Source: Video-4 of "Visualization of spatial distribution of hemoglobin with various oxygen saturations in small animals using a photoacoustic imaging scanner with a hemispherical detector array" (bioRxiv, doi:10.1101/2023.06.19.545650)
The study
The authors build a label-free photoacoustic scanner for small animals and use two laser wavelengths (756 and 797 nm) to map the S-factor, an approximate, relative measure of haemoglobin oxygen saturation, in healthy and tumour-bearing mice.

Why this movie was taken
4T1/Fluc breast cancer cells were injected into the fourth mammary fat pads of female BALB/c albino mice. Three anaesthetised mice (#1, #2, #3) were imaged daily from Day 0 (transplantation) to Day 11, except Day 6; mouse and day are printed. Centre: whole-body S-factor projection (x-y; mouse scan area about 4 x 6 cm). Side panels, when shown: x-z projections of a slab about 2 mm thick through the right tumour (screen left) and left tumour (screen right), seen from the tail end. Red circles mark tumour position, with the short diameter judged from photographs. Colour gives S-factor: red higher, yellow intermediate, blue lower. No scale bar.

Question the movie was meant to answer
Do the blood vessels and S-factor in and around the transplantation sites change over days, and if so when and where?

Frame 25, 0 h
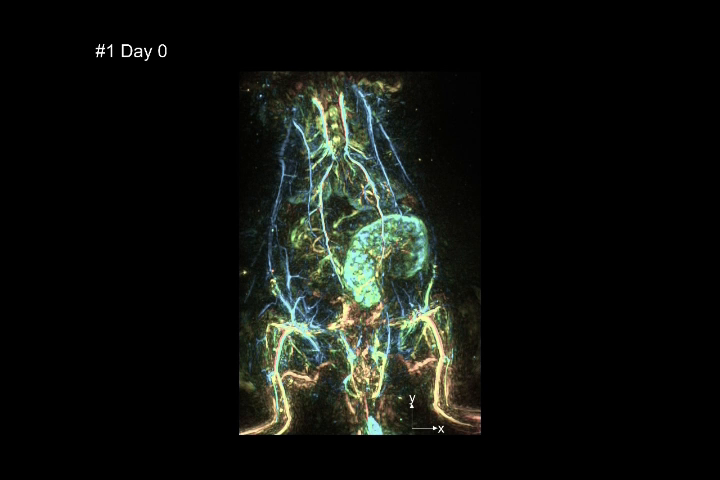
The circulation of an anaesthetised mouse is being mapped through haemoglobin, which absorbs the laser pulses inside red cells and so needs no added label. Because oxy- and deoxyhaemoglobin absorb differently at 756 and 797 nm, the S-factor ranks vessels by relative oxygenation. Arteries deliver oxygen-rich blood and veins return it after tissues have extracted oxygen. Here the paired trunks in the neck, probably carotids, and the femoral bundles include high-S-factor vessels, whereas long superficial veins along the flanks and their groin branches have low values. Two vessels descending the ventral trunk are probably the internal thoracic–epigastric pathway. The large lobed abdominal structure is probably caecum; its signal may come partly from gut contents, so its S-factor need not report blood oxygen.

The fourth mammary fat pads lie in the groin, drained by superficial epigastric veins. Implanted 4T1 cells will need oxygen; in other tumours, hypoxic cells release VEGF, which drives the growth of often leaky, tortuous vessels. The experiment asks whether such remodelling or an oxygenation change appears here.

On Day 0, the groin vessels taper and branch in an orderly way, with no obvious tumour-like vascular knot and no tumour circles. Left–right differences already exist, so each side needs its own baseline.

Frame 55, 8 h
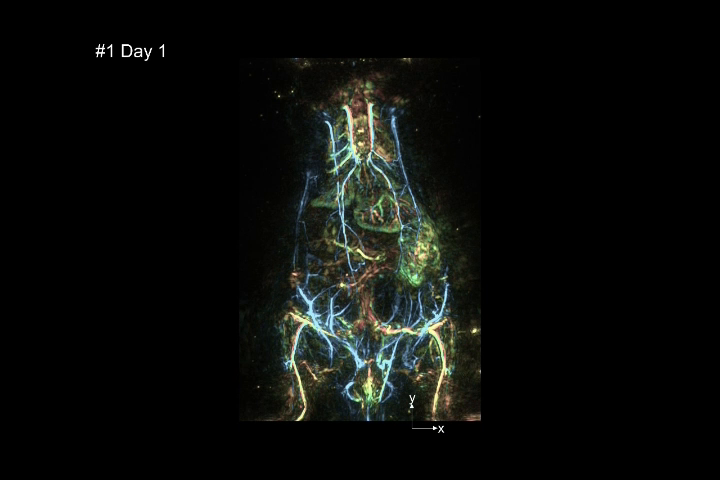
One day after transplantation, the groin veins carry more conspicuous, low-S-factor blood on both sides. Before the day changed, the Day 0 view gained circles marking the transplantation sites, beside superficial groin branches and without a vascular knot.

By Day 1, the vessel beside the left site has changed from intermediate to low S-factor, and fine veins fan out more clearly from both groins. Perineal vessels and the internal thoracic–epigastric pathway shift the same way, while the carotids and main femoral vessels keep high-S-factor components. Such a widespread, largely venous shift suggests that tissues extracted more oxygen from slower flow, perhaps through differences in anaesthetic depth or body temperature, rather than a tumour effect. Filling or compression of veins in a different posture could also make branches visible, so they need not be new vessels.

The large lobed abdominal structure is no longer in its former place, and a smaller, dimmer one lies in the left flank. This fits mobile gut with changing contents.

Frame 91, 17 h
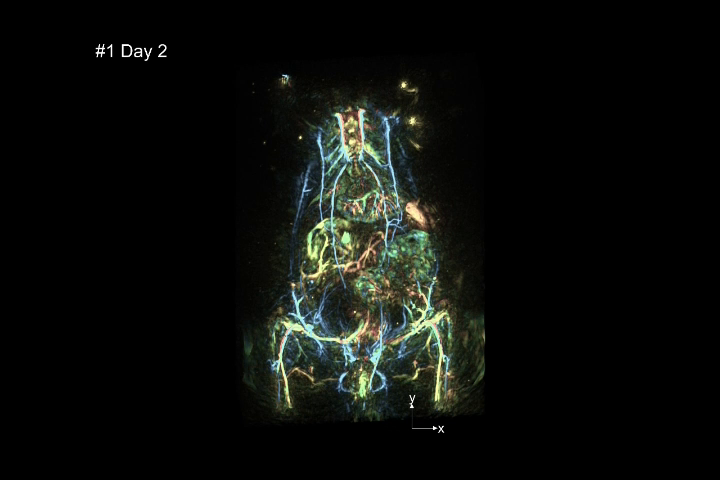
By Day 2 the groin circulation has partly reversed its Day 1 shift, and the left transplantation site shows a first hint of local change. The inner groin trunks read higher, especially on the right, and the fine low-S-factor veins fanning from both groins are less conspicuous. Such rapid reversal fits changing flow, oxygen extraction or venous filling better than new vessel growth. Because the internal thoracic–epigastric vessels stay low, this is not a uniform whole-body rise.

Beside the left site, the straight vessel of Day 0 now carries winding, intermediate-to-high-S-factor branches with fine side twigs, while the right trunk stays mostly low. Arterioles may have dilated there, probably through injection-site inflammation, or existing branches may simply show better beside emptier veins; one day cannot decide.

Before the day changed, the Day 1 depth sections showed shallow vessels at both sites but no clear tumour vascular network.

Gut loops have rearranged again, and intermediate-to-high S-factor vessels, probably mesenteric, now stand out. A compact high-S-factor body beneath the left ribs may be spleen or gut.

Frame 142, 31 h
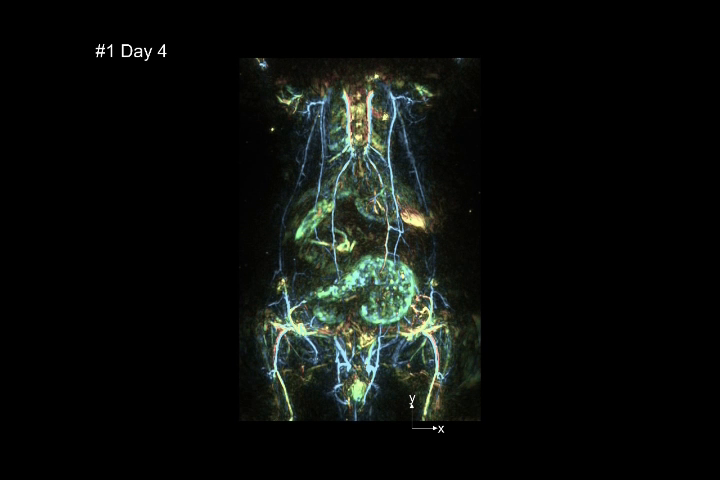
The left transplantation site is building an oxygen-rich vascular tangle, the first local change that outlasts the day-to-day swings. The Day 2 depth section already showed a high-S-factor layer beneath the skin on the left but not on the right. By Day 3, fine, winding high-S-factor vessels filled the left circle.

A branch from the tangle joins the inner left flank vessel, just beside the internal thoracic–epigastric vessel. It reads high near the tangle, intermediate at the junction and low toward the chest. That gradient fits under-extracted blood draining headward and mixing with oxygen-poor blood, although flow direction is not visible. Star-shaped vessels nearby are probably mesenteric.

Groin trunks on both sides rose on Day 3, so part of that change was systemic. By Day 4 the upper femoral bundles and right groin vessels read lower again, yet tortuous high-S-factor loops persist on the left. This favours local arteriolar dilation and remodelling, probably driven by inflammation or tumour-derived VEGF; true sprouting cannot be distinguished from better filling of existing vessels. High S-factor suggests inflow exceeds extraction, but does not exclude hypoxic tumour cells.

The probable caecum again fills the lower abdomen and may hide deeper vessels.

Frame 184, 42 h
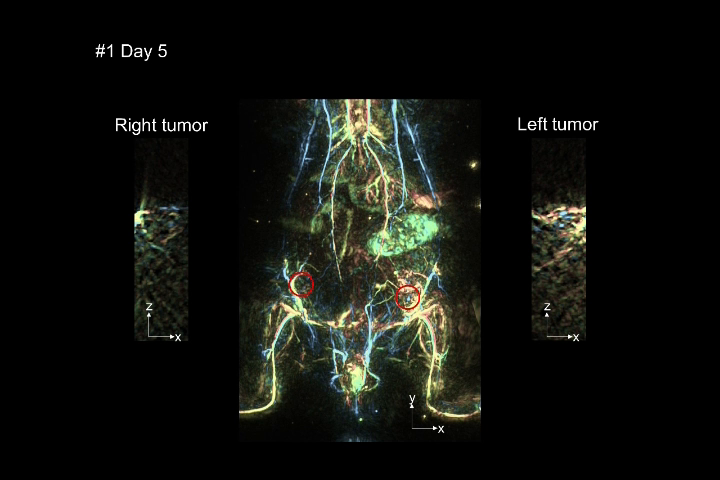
The left transplantation site now has a denser vascular bed, the strongest sign so far of local remodelling. The loops seen on Day 4 have become a crowded tangle of winding, high-S-factor vessels around the site and toward the head from the circle, with smaller low-S-factor spots inside it. Intermediate-to-high branches also run from the tangle toward the midline and meet a low-S-factor vein leading to the perineum, a possible second drainage route. The probable caecum has moved up and left, so some of these may simply have been uncovered. The left depth section shows high-S-factor vessels thickly packed beneath the skin; the right has a more limited patch at its lateral edge and no comparable tangle.

Much of the oxygenation rise is systemic: femoral bundles, groin trunks and both internal thoracic–epigastric vessels read higher, probably through greater flow or arterial saturation under anaesthesia. The tangle's one-sidedness still favours local vessel dilation and perhaps angiogenesis, driven by tumour-derived VEGF or inflammation.

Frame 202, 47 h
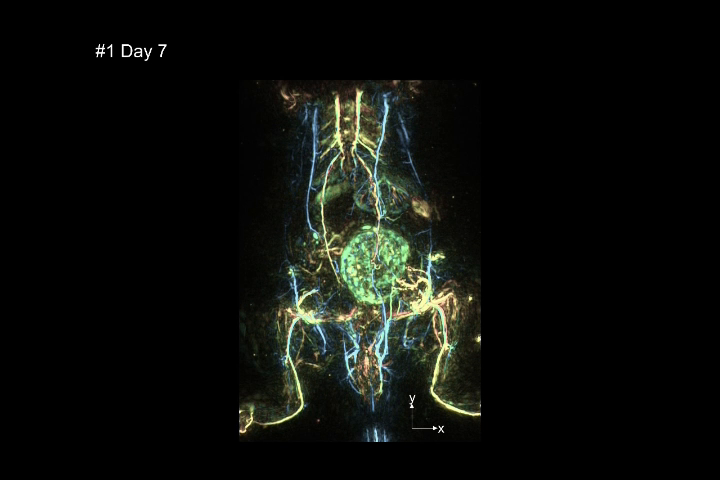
The left transplantation site is reorganising its blood supply from a fine tangle into fewer, thicker vessels, the pattern expected when heavily used channels enlarge and neighbouring ones regress or lose flow. Over the two days to Day 7, the crowded fine loops have given way to stout, winding vessels of intermediate-to-high S-factor that arch from the groin trunk around a darker centre and branch toward the midline. A growing tumour nodule could be pushing vessels to its rim, but without depth sections or circles for this day that is a guess.

The right site now has a more distinct curved branch of intermediate-to-high S-factor rising from its groin trunk, a weaker version of the left response that extends an arc already present on Day 5.

The upper femoral bundles again include more low-S-factor blood, so the left vessels' persistently high values are hard to explain by a systemic rise. Wide arterial feeders or fast flow with little extraction would fit. The probable caecum has returned to the midline and may obscure the tangle's inner edge.

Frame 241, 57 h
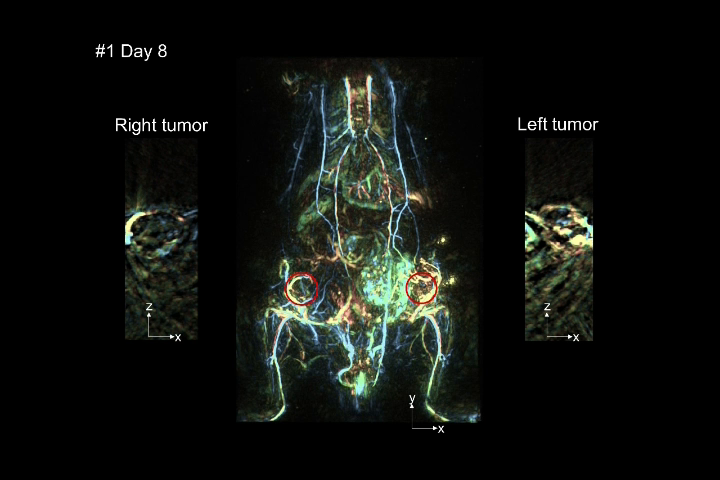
Both transplantation sites now look like small nodules supplied from their rims, which strengthens the earlier guess that growing tissue is displacing or recruiting vessels around itself. The Day 7 depth sections, shown before the day changed, and those of Day 8 reveal curved vessels around darker rounded interiors. On the right, a high-S-factor vessel arches over the lateral edge and matches the branch now tracing the circle. On the left, thick vessels surround a core with fine vessels and small low-S-factor spots. The dark interiors may hold capillaries too small to resolve, so they do not prove poor perfusion or hypoxia.

By Day 8 the femoral bundles and the right internal thoracic–epigastric vessel read lower, and veins medial to the right site are more conspicuous, suggesting slower flow or greater oxygen extraction. The left loops nevertheless stay intermediate-to-high, so remodelled, arterially fed channels probably persist. The probable caecum has shifted left and partly overlaps their inner edge.

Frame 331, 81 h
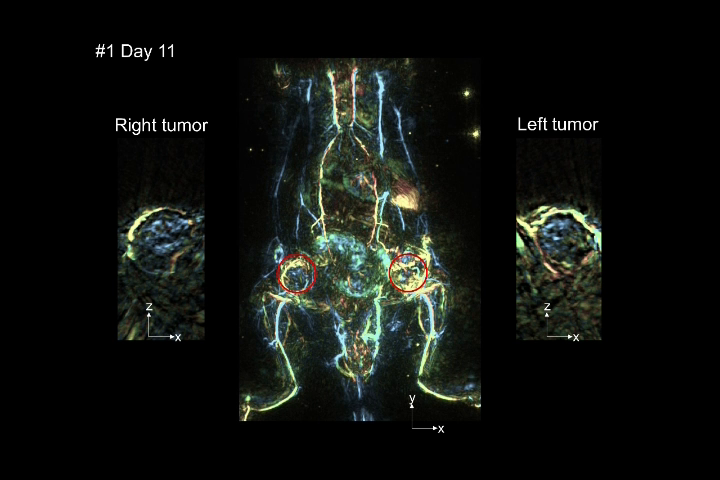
Both transplantation sites have become rounded nodules with an oxygen-rich rim and an oxygen-poor interior, as expected when tumour cells extract oxygen faster than blood replenishes it. The photograph-based circles have widened from about 5 to more than 6 mm since Day 8. Low-S-factor signal gathered in the right core on Day 9 and filled it by Day 10. On the left, the Day 9 depth section already showed a low-S-factor interior inside a thick ring, Day 10 was mixed, and by Day 11 a domed, distinctly low core lies beneath arching high-S-factor vessels.

The internal thoracic–epigastric vessels read higher than on Day 8, so a systemic fall is an unlikely cause. Slow, leaky or compressed flow, or pooled blood, could contribute; S-factor does not measure tissue hypoxia directly.

By Day 9 the midline vessel leading to the perineum, low on Day 8, had become a stout high-S-factor channel into the left nodule. It was more winding on Day 10; on Day 11 its lower part remains thick but reads intermediate, while gut overlaps its upper end. It probably drains under-extracted blood, as may a short high-S-factor stem joining the low left flank vessel, though flow direction is unseen.

The high-S-factor body beneath the left ribs looked larger on Day 10, then smaller; spleen pushed into view or changing stomach contents could explain this.

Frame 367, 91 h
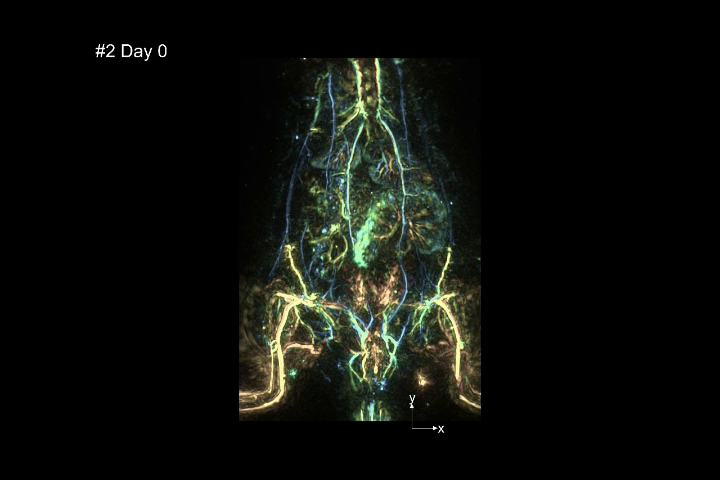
A second mouse now supplies an independent Day 0 baseline, so the loss of the nodules and their winding rim vessels is a change of animal, not tumour regression. Mouse #2's groin circulation is orderly and fairly symmetrical: a single straight trunk of intermediate-to-high S-factor runs headward from each femoral junction, probably along the superficial epigastric route, with no vascular knot or rounded oxygen-poor core.

The femoral bundles read intermediate-to-high along their length, above the mixed values of mouse #1 on Day 11, while the flank veins stay low. Warm, dilated hind limbs with fast flow and little oxygen extraction could explain this, but the internal thoracic–epigastric vessels read low to intermediate, so the rise is regional. Oxygen-rich groin vessels therefore precede any tumour here; later remodelling must be judged by new winding, branching or rim formation, not by S-factor alone.

Vessels fanning into a rounded loop in the left abdomen are probably mesenteric branches supplying gut.

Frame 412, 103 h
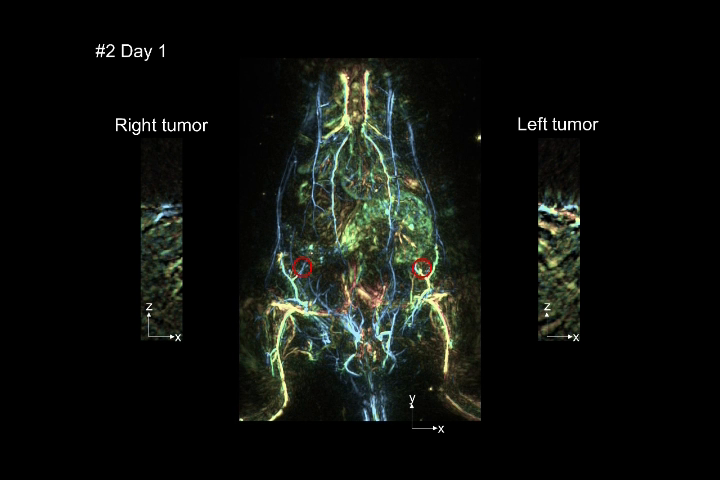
One day after transplantation, mouse #2's hindquarters show more low-S-factor blood, repeating part of mouse #1's Day 1 shift. The right groin trunk drops from intermediate-to-high to lower S-factor, the left less so, and perineal and fine groin veins become more conspicuous. Slower flow with greater oxygen extraction, or fuller veins, probably explains this. The upper internal thoracic–epigastric vessels do not fall with them, so the shift is regional, and Day 0's oxygen-rich groin trunks probably reflected a passing flow state.

Against that trend, the left site gains a forked intermediate-to-high-S-factor branch from the groin trunk, reaching the circle. Its depth section now shows mixed high- and low-S-factor vessels beneath the skin, whereas the right has mainly a shallow low-S-factor vessel. One day favours arteriolar dilation from injection-related inflammation, or better filling of existing vessels, over sprouting. The left circle also lies nearer the trunk than on Day 0, so the two sections may not sample the same tissue.

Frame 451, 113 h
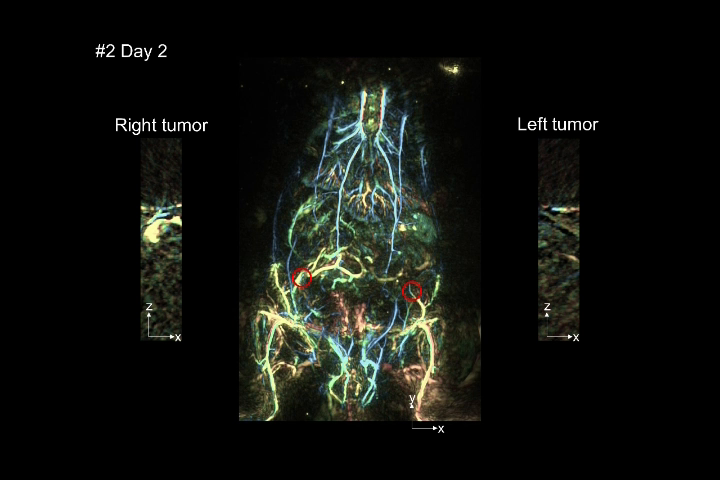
Mouse #2's hindquarters have reversed much of their Day 1 shift: both groin trunks, especially the right, and several femoral branches again read intermediate-to-high. Meanwhile the neck trunks and internal thoracic–epigastric vessels have fallen. Opposite changes at the two ends argue against a simple whole-body change in arterial saturation; regional flow and extraction probably changed, perhaps through limb warming or anaesthesia, though uneven light delivery could also bias S-factor.

Broad, branching high-S-factor vessels now run from the midline abdomen to the right circle, whose depth section shows a thick high-S-factor structure beneath the superficial veins. It is probably a mesenteric vessel or gut loop pressed against the body wall, brought into view as the large lobed gut structure moved away, rather than a tumour feeder formed in one day.

The left trunk still forks toward its site, but the depth section now shows only sparse, thin vessels. This weakens the earlier inference of a local inflammatory response, although the circle has shifted and may sample different tissue.

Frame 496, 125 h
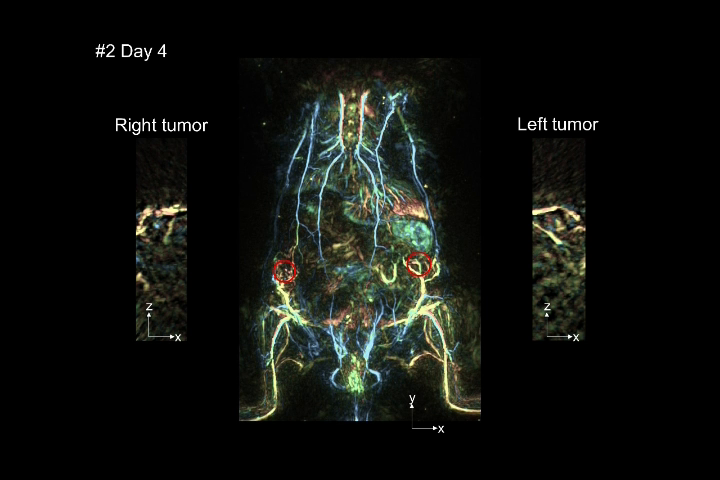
Mouse #2's transplantation sites are remodelling their blood supply on both sides, repeating mouse #1's early response but more symmetrically. On Day 3 the groin trunks became winding and sent curled branches to the circles. By Day 4 the right trunk ends in a fine, high-S-factor tangle with small low-S-factor spots, while the left divides into stout vessels curving around its site. Both depth sections show vessels arching beneath the skin over darker interiors.

The internal thoracic–epigastric vessels rose on Day 3 and fell by Day 4, when the upper femoral bundles also carried more low-S-factor blood. The persistent local signal therefore favours arteriolar dilation and remodelling, probably driven by inflammation or tumour-derived VEGF; sprouting remains unproven. A right flank vessel is intermediate-to-high near the tangle but low farther headward, perhaps draining under-extracted blood.

The broad midline branches shrank, then disappeared, supporting their mesenteric or gut origin.

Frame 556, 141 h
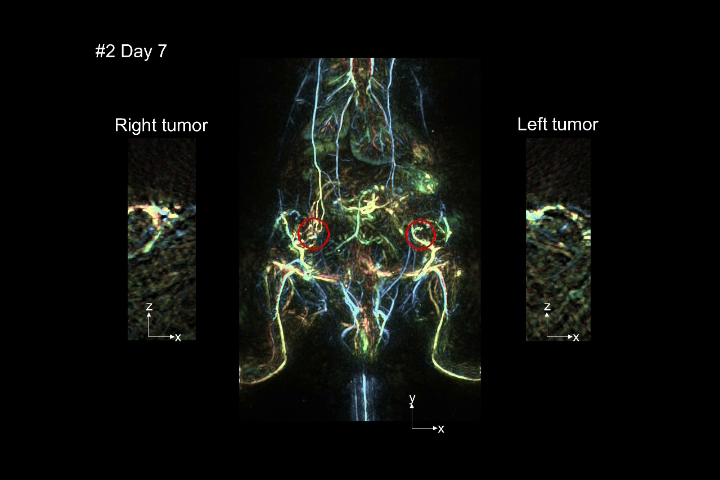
Mouse #2's right transplantation site now appears to have a larger outflow path. On Day 5 only thin branches linked its high-S-factor tangle to the flank vessel. By Day 7 several winding strands converge on that vessel, which stays intermediate-to-high farther toward the ribs before reading low. This strengthens the idea that it drains under-extracted blood, probably through low-resistance or shunting channels in remodelled tissue. Flow direction is not visible, however, so an artery alongside it could contribute. The left flank vein shows no such change, and the internal thoracic–epigastric vessels stay mostly low, so a systemic rise is unlikely.

At the left site, a stout groin branch now curls around the inner edge. Both circles have widened from about 4 to 5 mm, and the depth sections show vessels arching over darker interiors with scattered low-S-factor spots, consistent with growing nodules supplied from the rim.

The midline branching vessels are probably mesenteric, uncovered as the large left abdominal organ shrank or moved.

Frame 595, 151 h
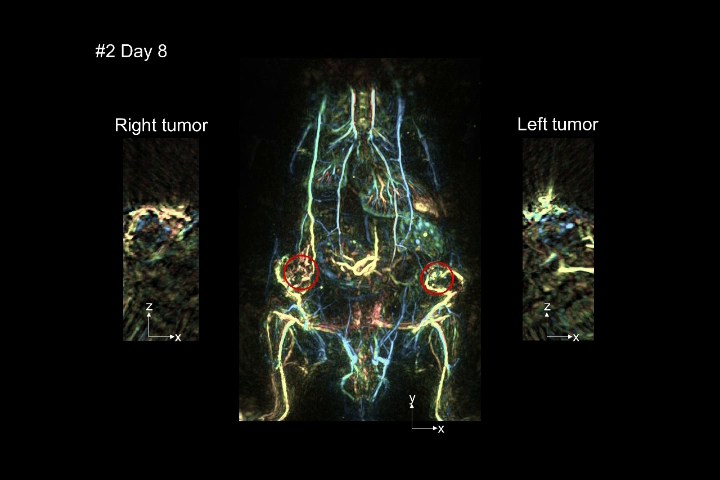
Mouse #2's nodules are starting to develop oxygen-poor interiors beneath oxygen-rich caps, the pattern mouse #1 showed over Days 9–11. By Day 8 the circles have widened again. In the depth sections, the left core carries the more obvious scattered low-S-factor signal, whereas the right has the stronger high-S-factor cap over a core that still mixes low and high values. Tumour cells are probably extracting more of the oxygen delivered, though slow or pooled blood could look the same.

On the right, a stout lateral branch and the flank vessel now bracket the tangle. The flank vessel stays intermediate-to-high well headward and intermediate almost to the armpit, while its left counterpart remains low. This further supports drainage of under-extracted blood, probably through shunting rim channels that bypass the core. At the left site, the groin branch has become a thick loop around the nodule.

The femoral bundles also read higher, so part of the rim signal may reflect regional flow. Thick midline vessels, again probably mesenteric, have rearranged with the gut.

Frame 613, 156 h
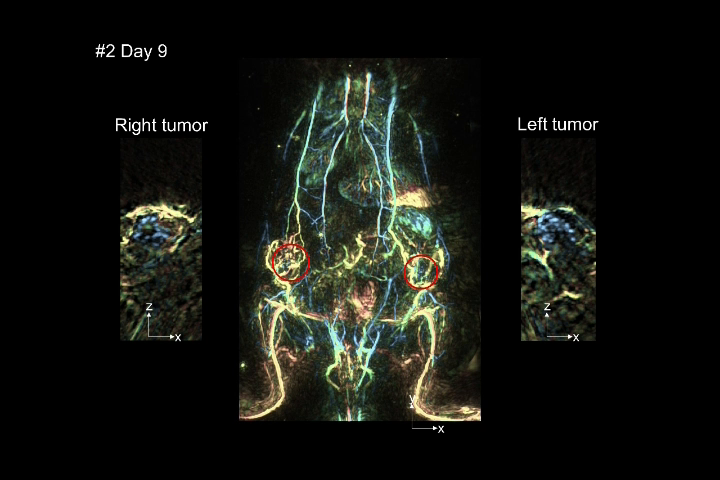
Mouse #2's left nodule now appears to drain under-extracted blood headward, as the right one began to do by Day 7. On Day 8 the left flank vein was low in S-factor along its length. By Day 9 it is thicker, with a stout high-S-factor segment leaving the nodule and fading through intermediate values toward the armpit. That gradient fits venous outflow diluted by oxygen-poor tributaries, although flow direction is not visible. Both internal thoracic–epigastric vessels stay low, which favours a local cause, probably low-resistance rim channels. The right flank vessel has become thinner and lower headward, so its earlier widening partly reflected variable flow or filling.

Both cores have also filled with denser low-S-factor signal beneath high-S-factor caps, and low spots now show within each tangle from above. Because the femoral bundles stay high, poor limb-wide supply is unlikely; tumour extraction, or slow or pooled blood, is more plausible.

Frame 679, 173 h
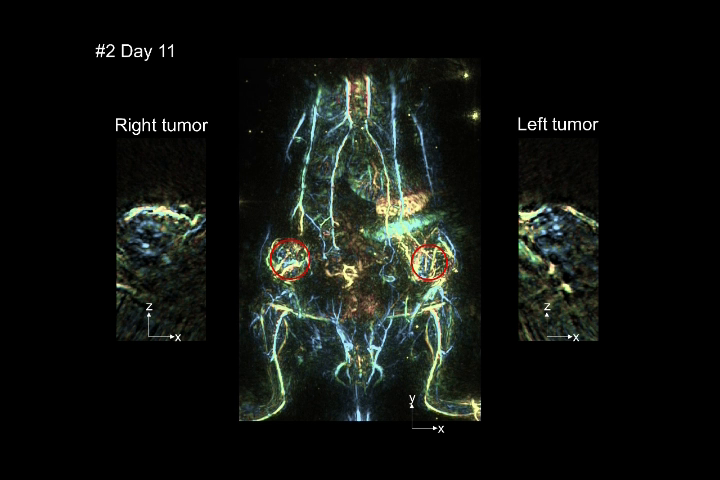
Mouse #2's nodules keep oxygen-rich rims while the hindquarters around them carry more low-S-factor blood. By Day 11 the femoral bundles have fallen from their high Day 9 values, most clearly near the groin, and perineal and groin veins read low. Slower limb flow with greater oxygen extraction probably explains this. The internal thoracic–epigastric vessels do not fall with them, so the shift is regional.

The stout, winding groin vessel that entered the right nodule is no longer evident, and the left groin connection reads lower. Altered flow, compression or overlap could account for this, so vessel loss is unproven. High-S-factor vessels nevertheless still cap both nodules, and strands now cross the left one beside low spots. The cores hold more widely spread low-S-factor signal, consistent with growing, extracting or poorly flushed tissue.

The left flank vein has returned to low values headward, but stout high-S-factor vessels still run from the nodule toward it, so under-extracted blood probably still leaves and is diluted sooner. The right flank vessel read low over most of its length on Day 10, then partly recovered toward intermediate values by Day 11. Outflow therefore seems to vary with flow from day to day rather than to have ended.

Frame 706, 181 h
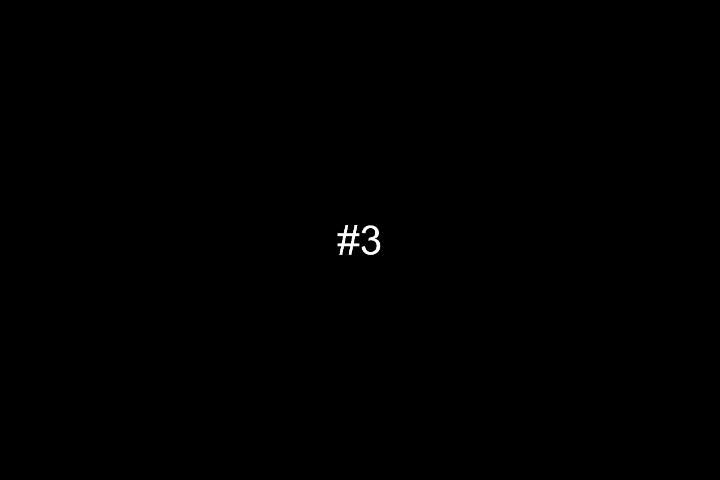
Mouse #2's record ends at Day 11, and no tissue is visible here because a title card introduces mouse #3. The disappearance of the nodules and vessels is therefore a change of animal, not regression or lost blood flow.

Two mice have now gone from orderly groin vessels to winding, oxygen-rich vessels around the sites by about Days 3–4, and then to nodules with a high-S-factor rim and a low-S-factor interior, which developed over Days 8–9 in mouse #2 and Days 9–11 in mouse #1. That repetition makes a tumour-associated response more likely than chance variation, although neither mouse separates angiogenesis from dilation of existing vessels, or oxygen extraction from slow or pooled blood. Femoral, flank and internal thoracic–epigastric values swung from day to day in both, so mouse #3 will be most informative if local remodelling persists through such swings.

